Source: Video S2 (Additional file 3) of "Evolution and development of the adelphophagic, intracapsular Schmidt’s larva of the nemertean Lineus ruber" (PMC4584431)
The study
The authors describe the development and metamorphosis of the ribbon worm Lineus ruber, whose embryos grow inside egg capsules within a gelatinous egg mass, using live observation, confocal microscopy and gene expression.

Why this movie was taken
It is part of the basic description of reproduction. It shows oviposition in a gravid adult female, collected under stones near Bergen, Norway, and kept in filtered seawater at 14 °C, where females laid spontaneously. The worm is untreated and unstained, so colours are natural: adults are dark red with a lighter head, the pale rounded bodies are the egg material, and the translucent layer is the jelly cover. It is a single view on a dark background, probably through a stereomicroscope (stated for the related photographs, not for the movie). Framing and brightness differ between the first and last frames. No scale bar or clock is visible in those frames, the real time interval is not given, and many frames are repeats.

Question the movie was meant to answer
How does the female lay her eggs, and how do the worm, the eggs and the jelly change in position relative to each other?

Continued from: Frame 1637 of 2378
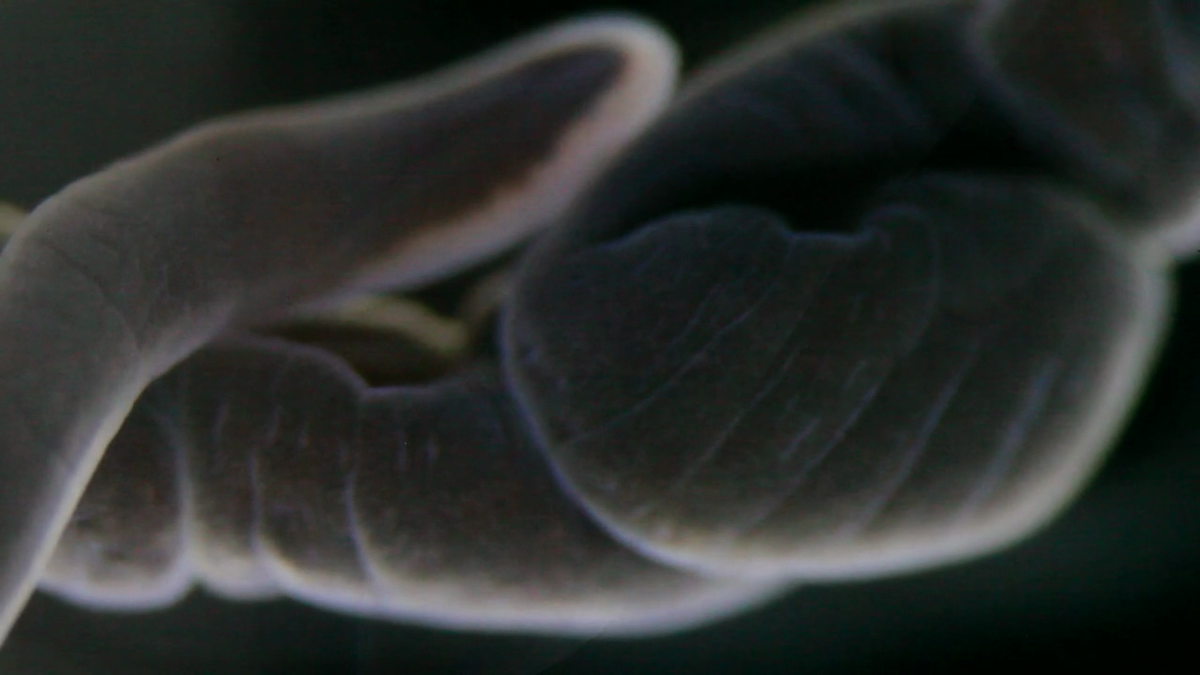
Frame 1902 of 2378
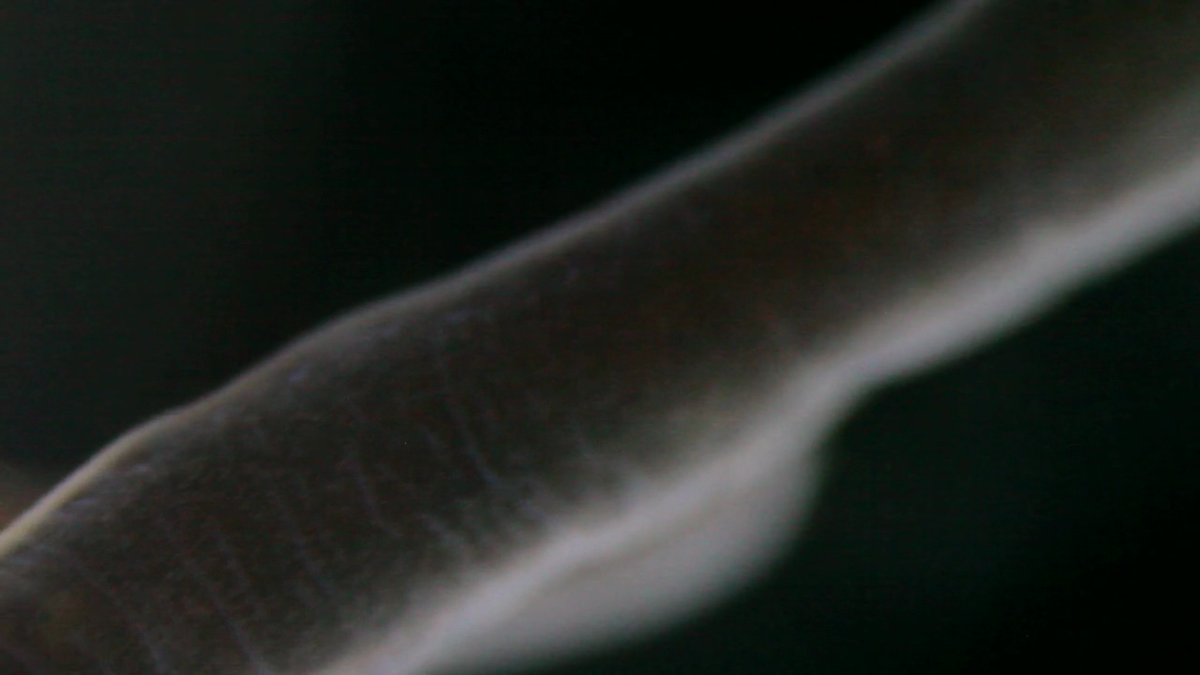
The female is now leading with her head and stretching forward over her own contracted trunk. The smooth end pushes steadily past the folded loop, and a lengthwise groove shows along its side with a reddish patch near the groove's rear end. That is the lateral cephalic slit of a lineid. The patch probably marks the brain region: nerve tissue of another nemertean, Cerebratulus lacteus, contains its own haemoglobin (PMC3430218), though this was not tested here. The slit appears first along one edge, then the other, so the head rolls or shows each of its paired slits in turn.

Circular muscles probably thin and lengthen the smooth forebody while cilia on mucus help it glide; neither is resolved.

After a dissolve, a closer trunk stretch glides steadily along its own axis in the direction the head had taken, moving by about its own width. Neighbouring creases spread apart as they travel and the deeper ones soften, so this stretch is also elongating, and finer wrinkles follow behind it. The blurred pale lobe beneath is probably another body stretch or fold. No eggs or jelly are visible.

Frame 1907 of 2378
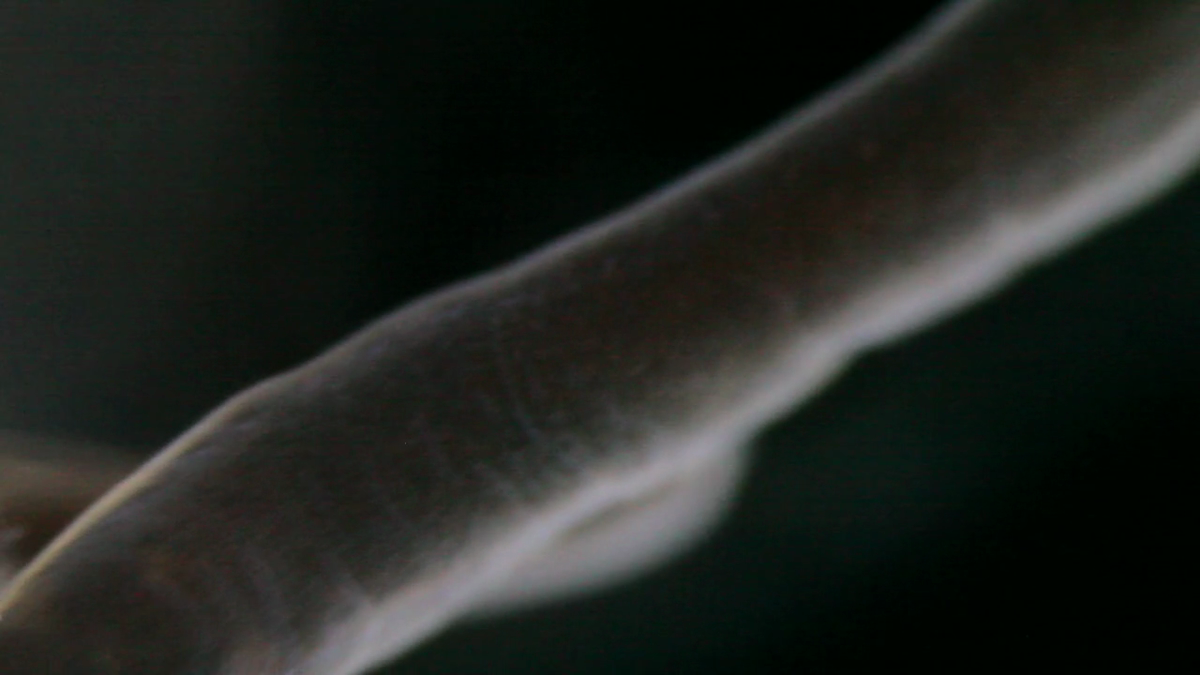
The female shows no new shape change here: the view widens over these frames, so her trunk, its wrinkles and the pale lobe beneath all shrink together. This narrowing is magnification, not slimming, and says nothing about her muscles. The trunk keeps its fine transverse wrinkles, and the lobe keeps its place beside it, still best read as another stretch or fold of her body out of focus.

The wider view adds some anatomy. Another reddish-brown stretch lies behind the trunk, so she remains looped, and a little pale material enters next to her flank, too little to identify. No egg can be made out yet.

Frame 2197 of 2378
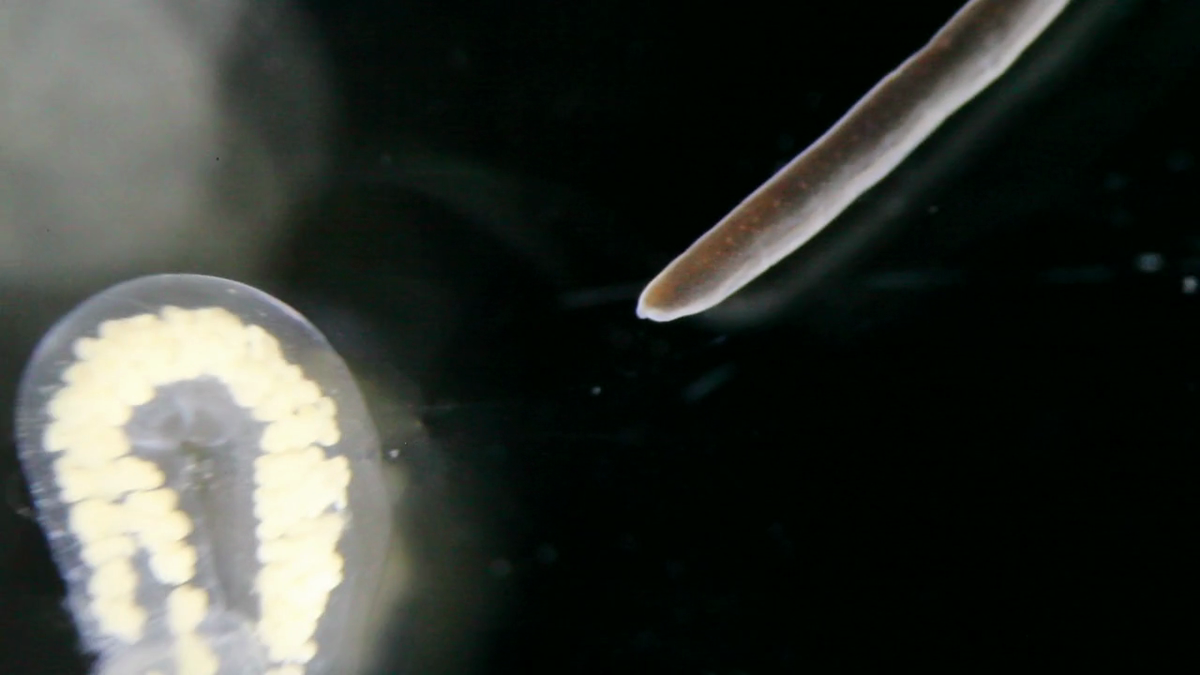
The female is leaving her laid eggs: her trunk slides past and away from the jelly until her probable tail trails clear, with open water between it and the egg mass. Early on, jelly and eggs press against her flank, joined near the contact by what look like fine bridges, probably mucus. The egg mass stays still there while her wrinkles travel forward past it. A small whitish shred beside an orange spot rides along on her, perhaps a scrap of mucus or jelly, but no eggs follow. The tapered tip, with a small pale nub and no cephalic slit, comes last, so this is departure led by the unseen head. Her shallow creases travel and soften, suggesting muscular length changes during probable ciliary gliding on mucus.

In a wider view, the jelly keeps its smooth outline and horseshoe of egg groups, with folded, translucent material and no worm between the limbs. It therefore holds the eggs without her, and packaging the brood needs no continued coiling. Departure after laying fits this sequence better than preparation to lay. Her dark wall shows no pale egg rows, but could hide unspent eggs.

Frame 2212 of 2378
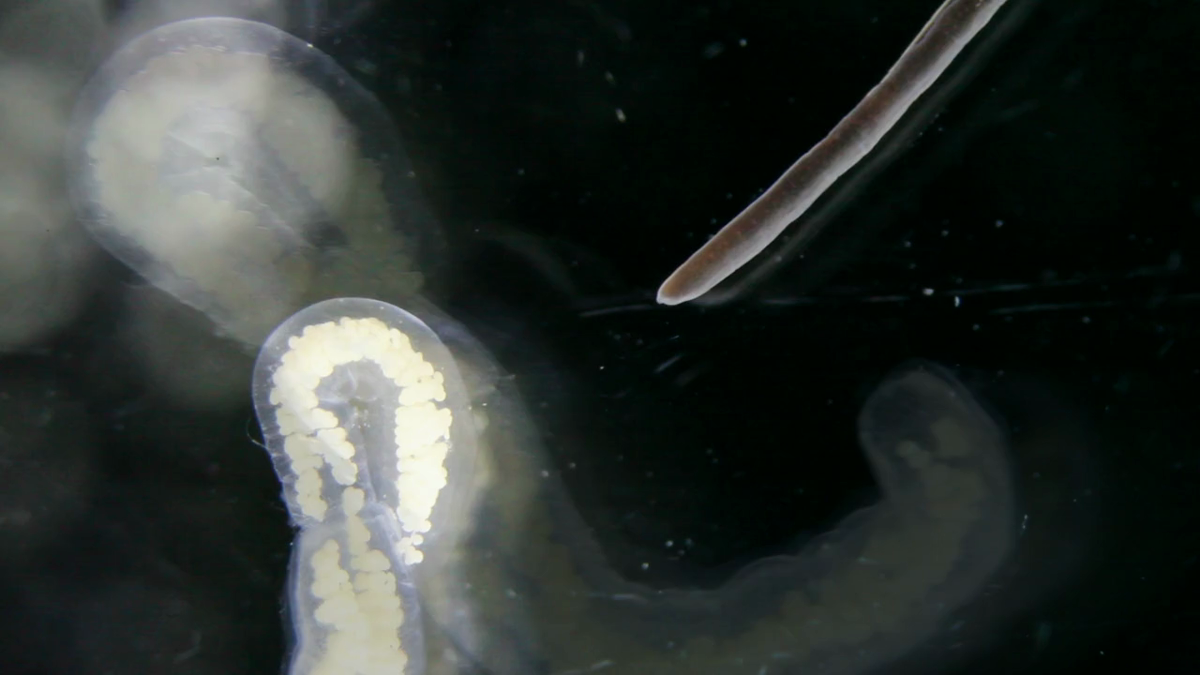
The female has left behind a longer egg mass than the earlier view showed, and her tail stays clear of it. The view widens here, so her apparent slimming and the shrinking eggs are not biological. Allowing for the change in scale, the gap between tail and eggs may be slightly larger, consistent with her still gliding away.

The horseshoe is only the rounded end of this mass: past a pinched collar, the jelly continues as another tube-like stretch with its own egg groups. The grey centre of the horseshoe, with its folded translucent lining, is either the collapsed space her trunk filled or simply the space enclosed where the tube bends back on itself. The collar could be a fold or two overlapping stretches. The jelly holds its form and rows without her.

A long curved tube and a second rounded end that brighten over worm and water alike belong to another shot dissolving in, not to new laying. A separate pale, blurred body behind the mass shrinks with the widening view, so it lies in this scene, but too far out of focus to identify.

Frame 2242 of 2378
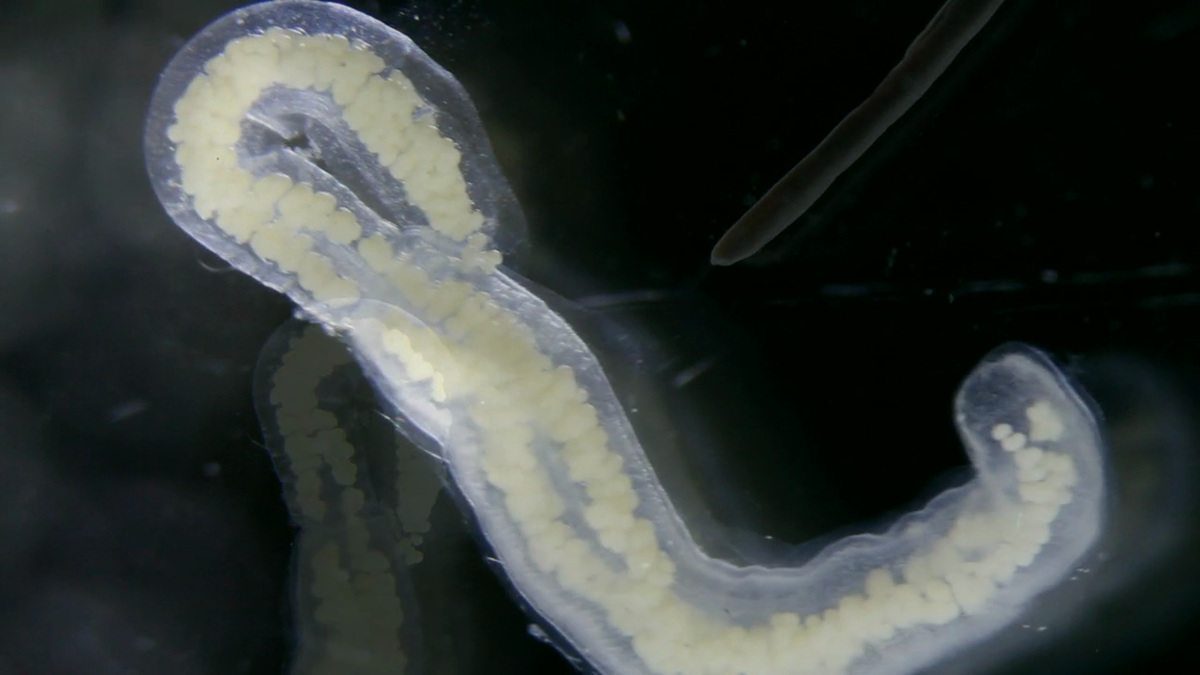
The female glides farther from her finished brood: before she fades out, her tail tip moves roughly two body widths along her own axis while the egg mass stays put, so the widening gap is real. The especially bright eggs are overlapping shots, not new laying.

The incoming view shows more of the spawn as one continuous jelly tube. Two egg rows flank a grey channel along much of it, fitting release from paired, serial ovaries around a trunk that has since gone. Its layout repeats, rotated, that of the tube she occupied at the start: a loop at one end, a straighter stretch with paired rows, a bend, and a hooked end where the rows merge and thin to a few loose eggs beneath an egg-free jelly cap, as they did around her probable tail. This is therefore probably the same brood, still holding the shape of her curled body, though an identity cannot be proved across the cuts. The loop now lies folded against the tube around a dark slit. The mass shifts without changing shape, consistent with a dish or camera movement.

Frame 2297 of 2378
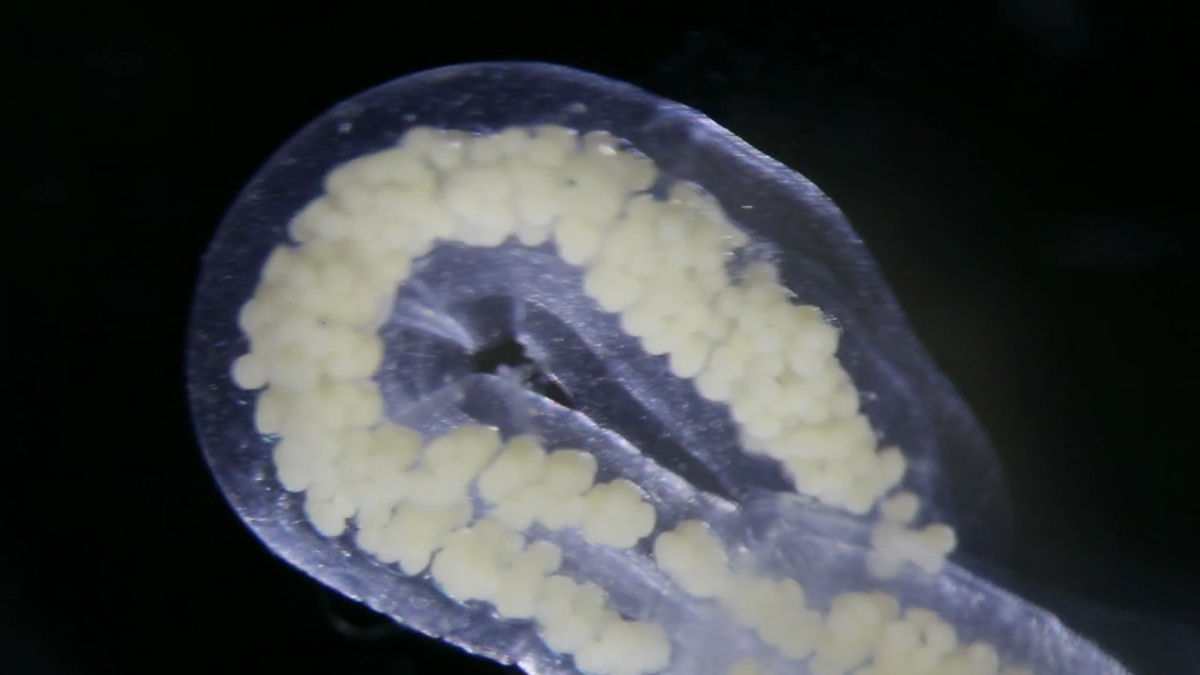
The finished brood now sits undisturbed without the female: her tail fades out with the dissolve rather than gliding off. The egg mass then holds its shape and egg arrangement until a closer view replaces it. The eggs look larger only because of magnification; none are added and no cleavage is visible.

The rounded end supports a tube folded back on itself. One limb ends in a few loose eggs resting at the collar, like the small isolated group that ended the row in the opening view, while the other continues into the longer string. The dark slit between them, edged by torn-looking shreds and streaky sheets, is probably a gap where the jelly surfaces did not fully fuse. The grey centre here is most likely the space between limbs, while her trunk's former channel would lie between paired rows within a limb, where a narrow gap still shows.

Around the bend, the rows crowd into one broad band, probably squeezed together by her curled posture. The clear, egg-free outer jelly presumably came from her skin glands and would cushion the eggs.

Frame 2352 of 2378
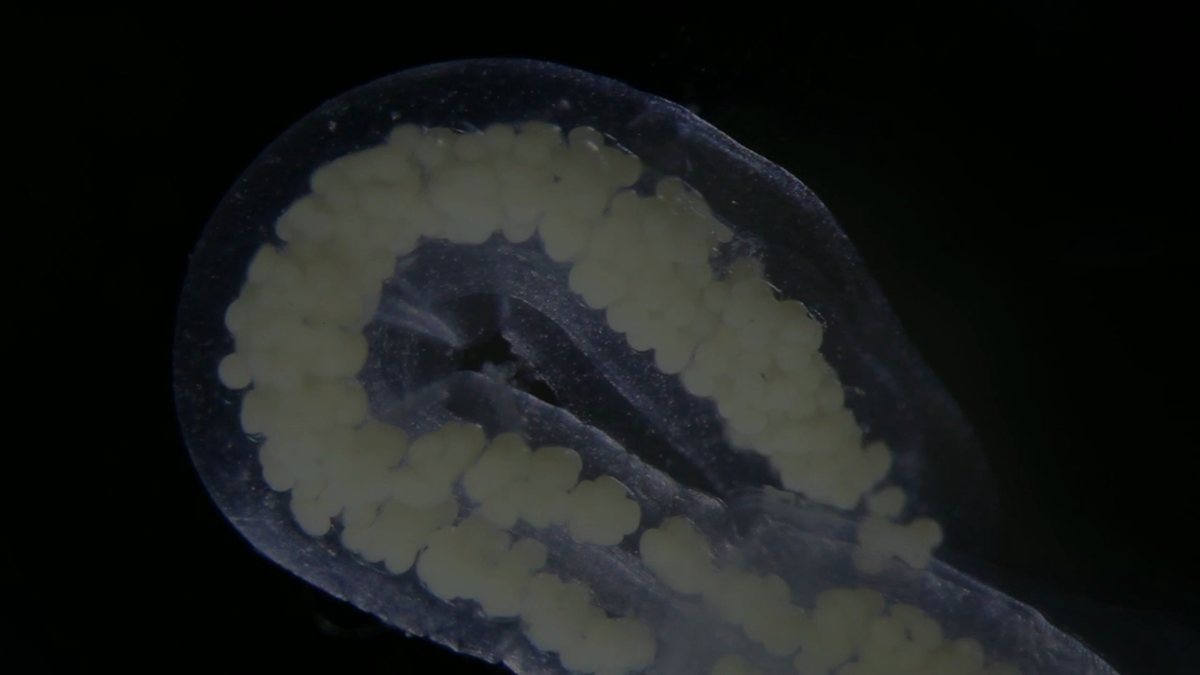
The finished egg mass stays stable without the female. It shifts slightly back and forth as a whole, while every egg, the loose few at the collar and the shreds around the central slit keep their places, so a moving dish or camera explains the motion. The final dimming is the movie fading out, not a change in the eggs, and no cleavage is visible.

Sharper views show the jelly along the inner bend drawn into small points between neighbouring eggs. It probably moulded closely around them while soft, or a thin capsule wall lies there, though no wall is resolved. Fine specks keep their positions in or on the jelly, as expected of a set gel. Some streaking I noted earlier was motion blur, but the pale folds reaching the slit are real.

Overall, the movie supports a female laying within her own jelly and then leaving it behind. Eggs emerging from her pores were never clearly seen.

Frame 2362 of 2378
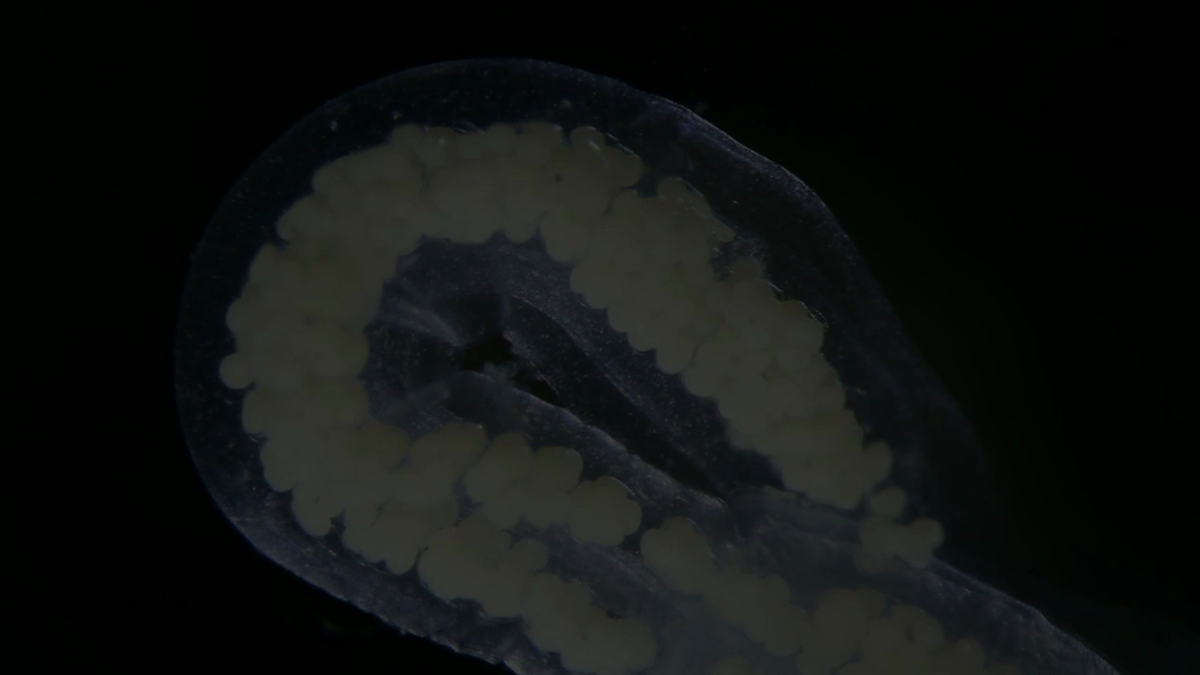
The finished egg mass does not visibly change. Every egg, including the loose few at the collar, keeps its place, as do the pale folds and shreds around the central slit, while the whole scene darkens evenly as the movie fades out. The dimming therefore says nothing about the eggs or the jelly.

The jelly goes on holding the egg rows and its own folded shape with no worm inside, as expected of a set gel. The absence of cleavage means little over so short a stretch, since early divisions in nemerteans generally take hours at cool temperatures. Whether these eggs are fertilised, and where the capsule walls lie, remains unresolved.

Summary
The female *Lineus ruber* lays inside a jelly tube around her own body, then leaves it behind as a finished brood. At frame 52 she already lies within the jelly, with pale eggs in lumpy rows along her flanks. Nemertean ovaries generally repeat along both sides of the gut, which probably explains the rows; her skin glands presumably secrete the jelly. Through frames 52–717 her trunk flexes and slides beneath egg clusters that keep their neighbours; a passage run about twenty times faster (about 365–500) shows this flexing is cyclic, and eggs are uncovered behind her as well. Closer views (747–1347) enlarge the same loop: she is still inside, and smooth eggs pressed together in discrete groups slide around her. In tight shots without visible spawn (about 1370–1900) she contracts, swings her head over and pushes it forward, and then glides along her own axis while elongating, probably using body-wall muscles. From about 1910 to 2242 she slides past and away from the jelly, tail last. The mass then keeps its form without her to the end, with no visible cleavage. Dissolves, zooms and the change of speed leave real durations unknown.

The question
The movie answers this partly. It clearly shows the female inside jelly with eggs arranged along her trunk (52–1347), her trunk shifting relative to those eggs (342, 632), her trunk sliding past the still egg mass and her tail moving away (1925–2242), and the jelly and eggs keeping their arrangement without her (2297–2362). The sequence supports eggs being deposited between body and jelly, after which she slides free, head first. It does not show eggs emerging from pores, jelly being secreted, or her full withdrawal from the tube. The abandoned tube repeats the loop, paired rows and hooked, thinly filled end of the tube she occupied at the start, so it is probably the same brood, but the cuts prevent proof.

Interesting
1. Eggs sit in discrete groups with flattened contacts, and fine strands run from some gaps or groups to the sheath's inner side (747–1347). Each group could be one ovary's output, with strands marking capsule walls or necks. In another movie from this study, of later development, embryos lie in separate, thin-walled compartments within the jelly, which fits one capsule per group. I am fairly confident of the grouping, but not of its origin. Sections of a laying female, and membrane or mucus stains on fresh spawn, would test it.

2. Several eggs carry a small dusky spot that moves with them (1207). It could mark the animal pole or maturing nucleus, or be only a surface dimple. Confidence is low. DNA and tubulin labelling, with timed imaging to first cleavage, would distinguish these.

3. The folded end of the spawn surrounds a slit edged with shreds (2297–2362), and the whole tube keeps the curled layout she held while inside (52–717). Her posture may shape the jelly while it is soft, with touching surfaces fusing incompletely. Confidence is moderate for the shaping and low for the fusion. Continuous filming, with beads added to track the jelly as it sets, would test this.

